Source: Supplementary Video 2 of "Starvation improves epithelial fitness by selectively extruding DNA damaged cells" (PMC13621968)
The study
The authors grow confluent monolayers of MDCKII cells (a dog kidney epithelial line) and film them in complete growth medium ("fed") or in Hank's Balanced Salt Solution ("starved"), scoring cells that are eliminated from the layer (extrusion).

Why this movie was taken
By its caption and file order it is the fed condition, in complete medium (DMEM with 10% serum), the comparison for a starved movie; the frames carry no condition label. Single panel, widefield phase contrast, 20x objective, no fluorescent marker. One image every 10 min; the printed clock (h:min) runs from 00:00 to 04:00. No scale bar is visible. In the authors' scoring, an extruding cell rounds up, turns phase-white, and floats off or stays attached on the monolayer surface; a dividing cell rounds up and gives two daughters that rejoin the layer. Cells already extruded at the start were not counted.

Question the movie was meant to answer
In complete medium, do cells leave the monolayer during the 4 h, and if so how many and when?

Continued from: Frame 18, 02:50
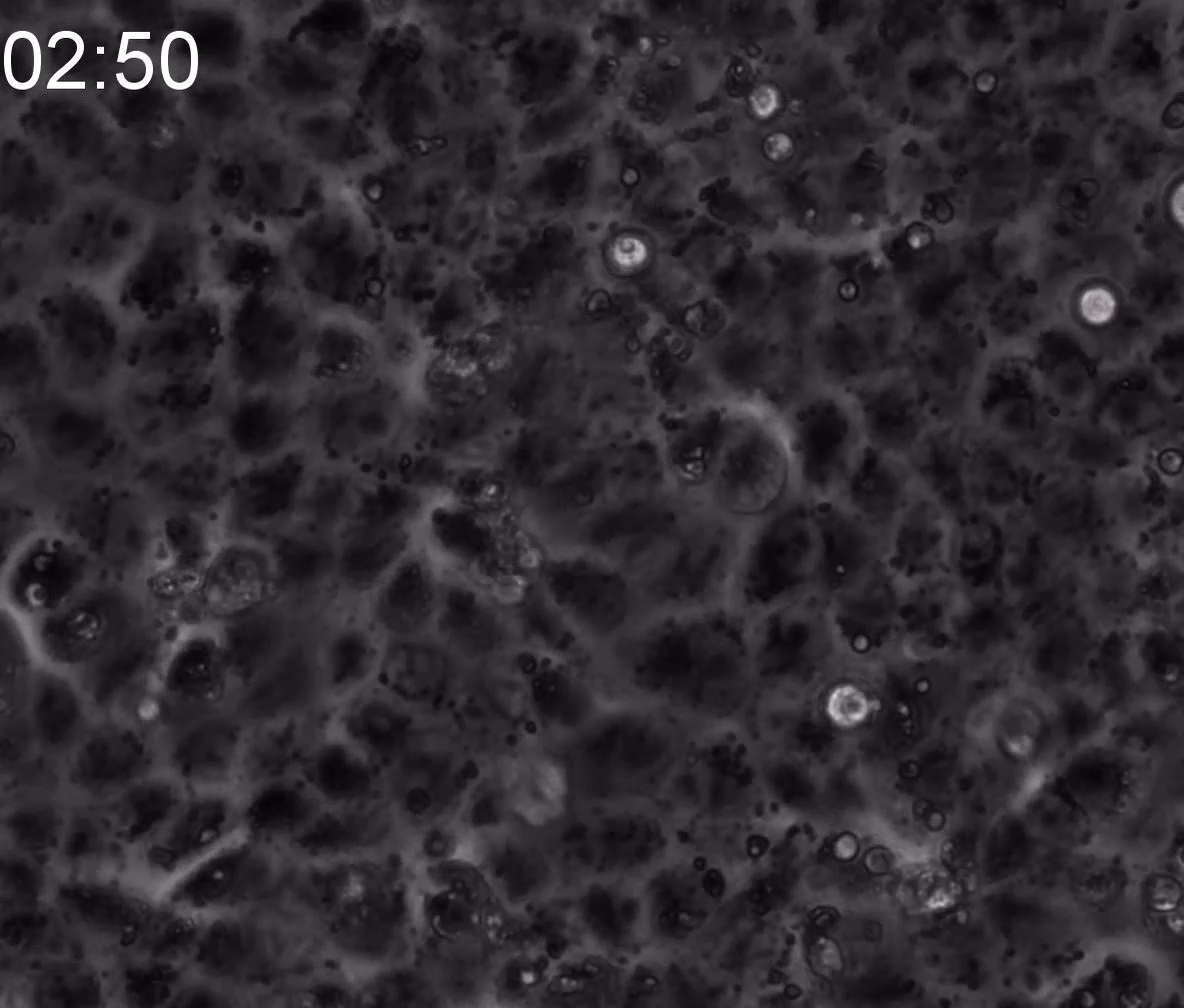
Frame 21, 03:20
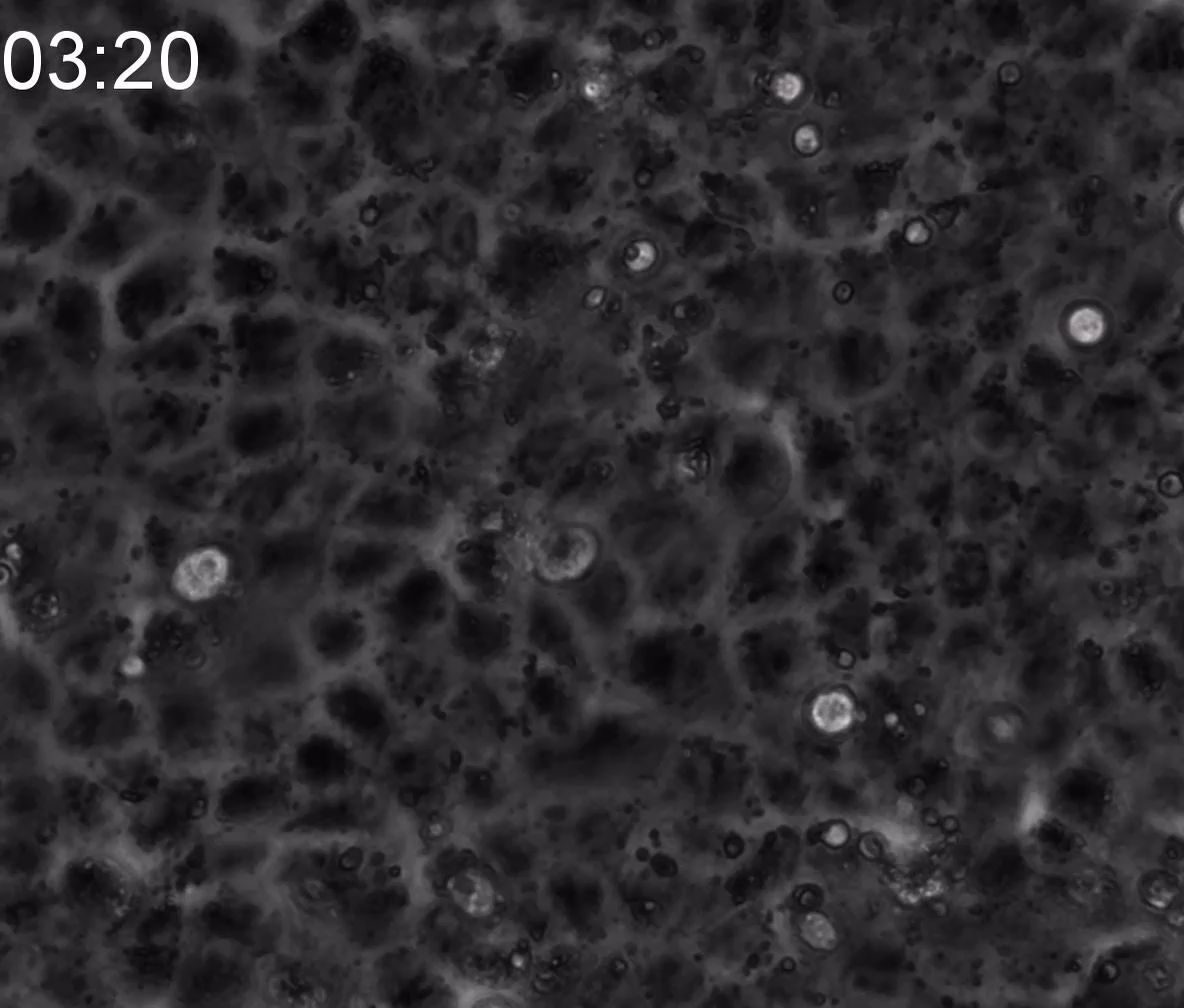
The layer probably completes one extrusion while other dying cells break down. The candidate at the left, granular at 02:50, blebs at its edge, contracts and becomes a compact phase-bright body by 03:20. It forms no daughters, and the sheet around it shows no gap, as expected if neighbours close beneath it.

Left of centre, the blebbing mass rounds into a large and a small body by 03:10, then one partly bright sphere. Blebs may have coalesced, so a cell can bleb violently first and round up an hour later; a second cell leaving there is less likely, because a dark cell still occupies the rest of the site. At the lower right, the granular body that replaced a dark cell breaks into a cluster of bright granules, a further probable death.

Near the bottom, older granular material inside a dark outline condenses into a bright oval by 03:00 and persists, a possible extrusion whose start was not seen. Near the top, a granular body condenses around a bright core, possibly a dying cell.

The central oval cell still has not divided after an hour, weakening the case for mitosis. Bright bodies seen for only one time point probably floated past.

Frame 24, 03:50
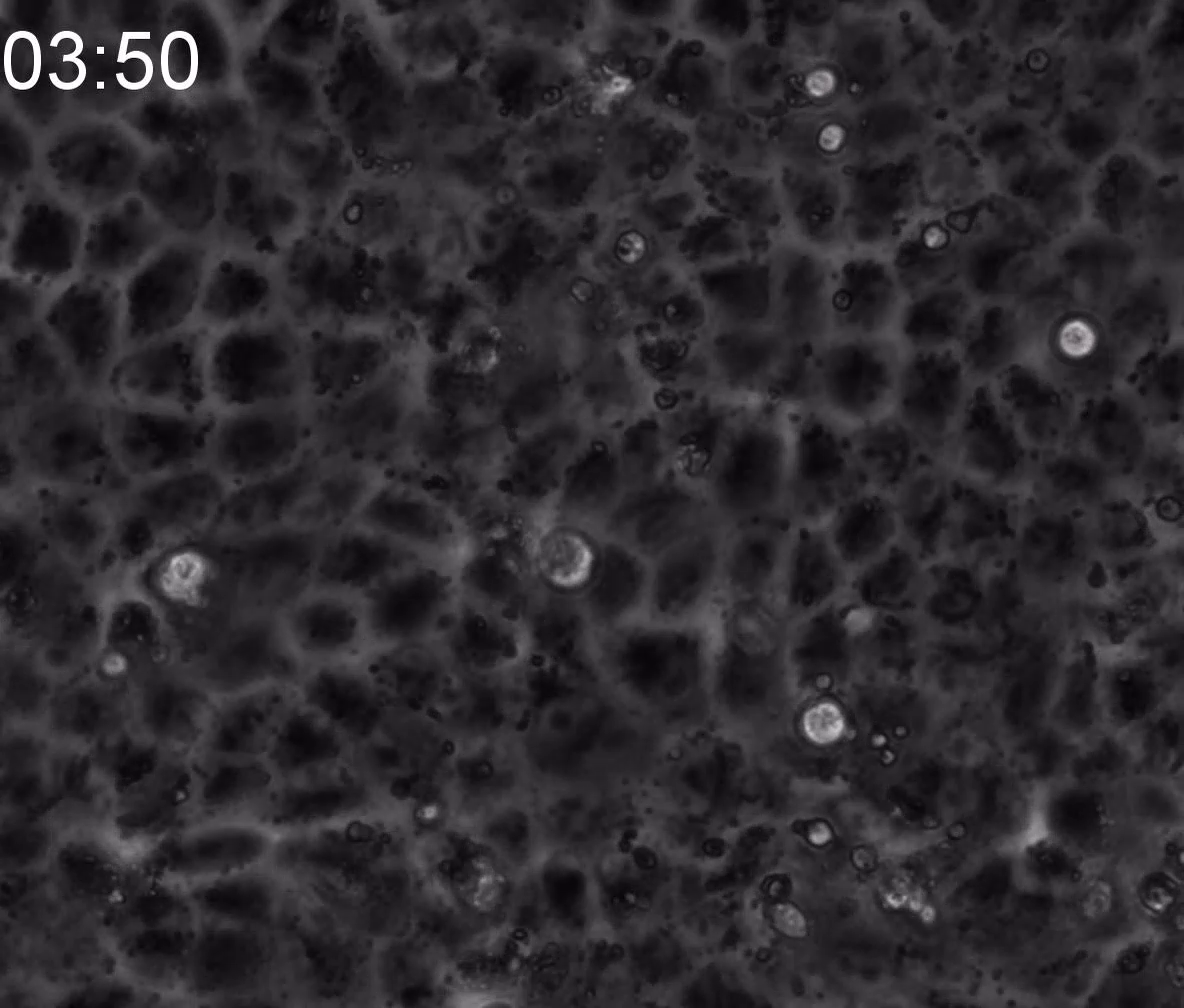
The layer probably finishes expelling the cell left of centre, whose partly bright mass becomes a fuller phase-white sphere by 03:50 while the granular material beside it thins. Dark neighbours abut it without a gap, consistent with closure beneath. This supports at least one real loss there.

The extruded cell at the left stays attached but unstable. A granular lobe lies beside it at 03:30 while the main body loses about a third of its area; the lobe is gone and the area regained by 03:40. That exchange suggests the cell pushed out and retracted a large bleb, rather than debris passing by. It has formed no daughters that respread.

The central oval cell loses its smooth outline by 03:40 and looks flat and polygonal again, with no clear daughters. It has apparently stayed in the sheet, so my extrusion option there now looks unlikely.

Dying cells keep breaking down. The bright oval near the bottom dims into granules, the small bright-cored body in the upper middle fades, and the condensed body near the top brightens, then becomes ragged by 03:50, probably fragmenting.

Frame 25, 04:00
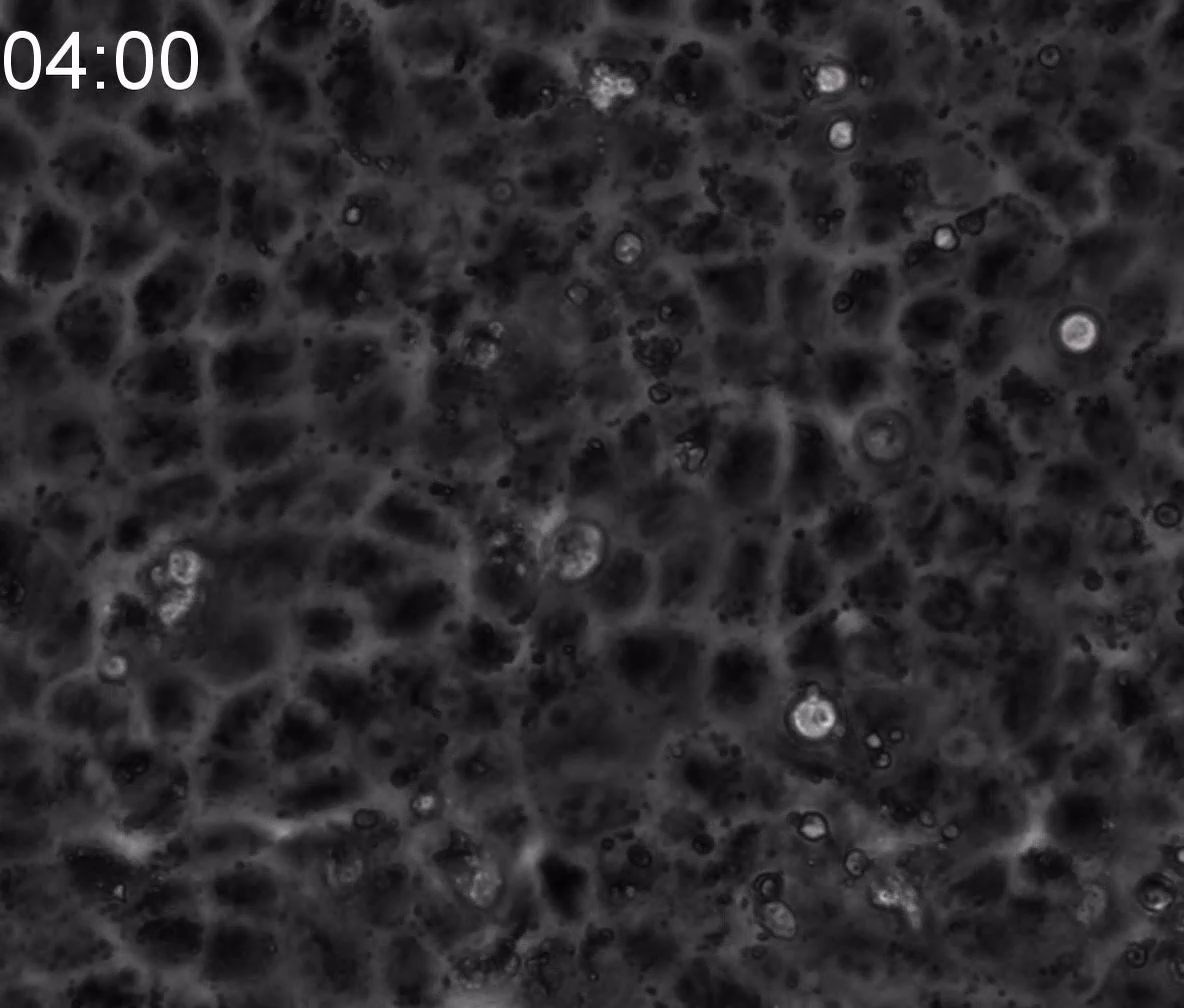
The monolayer ends the recording closed while cells it has probably expelled break down on its surface. At the left, the phase-bright cell splits within 10 min into two dimmer, irregular granular lobes whose combined area matches the single body before. Such ragged lobes look more like apoptotic fragmentation than daughters, though no later frame shows whether they respread. Near the top, the ragged body separates into a cluster of vesicles.

Left of centre, the sphere dims and becomes slightly oval and granular, perhaps as its membrane starts to fail; granules persist over the adjacent cell. A dim, ringed body right of centre appears without earlier rounding there, so it probably floated in.

Cells therefore do seem to leave this layer in complete medium: about six well-supported losses, and perhaps ten with weaker candidates, spread from the first half hour onward. Yet bright bodies do not build up on the layer, with about seven at the start and about six now, because earlier ones fragmented or drifted away. No division is clearly resolved. Comparison with the starved movie is needed to tell how nutrients affect this rate.

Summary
This MDCKII epithelium keeps its barrier continuous while probably shedding cells onto its apical surface. In MDCK layers studied elsewhere, neighbours close such sites with basal lamellipodia and a contractile actomyosin cable [PMC7810754]. Here neighbours crowd dying cells and no open gap appears, but the machinery itself is unlabelled. The layer already carried shed cells and remnants at 00:00.

Near the lower left, a flat cell blebbed at 00:30, rounded by 00:40 and fragmented by about 02:00. In the upper left, two separate neighbours rounded from 00:20 to 01:20, stayed together, then collapsed into granules by 02:50. Left of centre, a cell blebbed at 00:50, rounded by 01:10, moved off its site by 01:30 and was gone by 01:40. Nearby, another site blebbed at 02:00–02:20, then resolved into a bright sphere between 03:20 and 03:50. At the left, a cell rounded from 02:40, was phase-white by 03:20 and broke into lobes by 04:00. At the lower right, a granular body replaced a dark cell at 02:40 and fragmented. Most dying cells disintegrated or drifted away within one to two hours, so phase-bright bodies did not accumulate: about seven at the start, about six at the end.

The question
Yes, cells probably leave the layer in complete medium: I estimate about six well-supported losses and perhaps ten in all, spread from the first half hour to the end. That loss occurs is fairly well supported; the exact number is not. The best-supported cases are the lower-left cell (00:30–00:50), the upper-left pair (00:20–02:50), the two left-of-centre cells (00:40–01:40 and 01:50–03:50) and the cell at the left (02:40–03:20). Weaker candidates are two at the lower right (01:00 and 02:40), one in the upper middle and one near the top. Pairs, blebbing, settled debris and drifting bodies blur the count, and bright cells present at 00:00, including the persistent one right of centre, must be excluded. No division is clearly resolved. In the study's starved movie, round bodies on the layer rise from roughly ten to about forty over the same 4 h, so the fed layer's steady number is the contrast. One field of each cannot establish a rate, and the frames carry no condition label.

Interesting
Two touching cells in the upper left round, persist and collapse together. They were separate cells from the start, so this could mean joint extrusion, with one death promoting the next, or damage from the corpse that broke up beside them. They could still be sisters from a division before filming. Confidence in their loss is fairly high; in its cause, low. Histone and membrane reporters with a caspase sensor would help separate these.

Near the centre, one cell rounded by about 00:50, relaxed by 01:30, rounded again by 02:20 and was polygonal at 03:40, with no division. This could be an abandoned extrusion, a failed mitosis or temporary swelling. Confidence in the repeated shape change is moderate; in the cause, low. Confocal height imaging with nuclear and myosin markers would test this.

Some cells bleb before forming a sphere, while others round more smoothly. Apoptotic and live extrusion may coexist, although blebbing alone does not prove apoptosis. In other epithelial work, crowded live cells with the least energy are chosen for extrusion [PMC12571905], which may bear on how feeding limits loss. Imaging caspase activity, membrane integrity and ATP, then inhibiting caspases or ROCK, would show whether these are separate routes or stages of one.

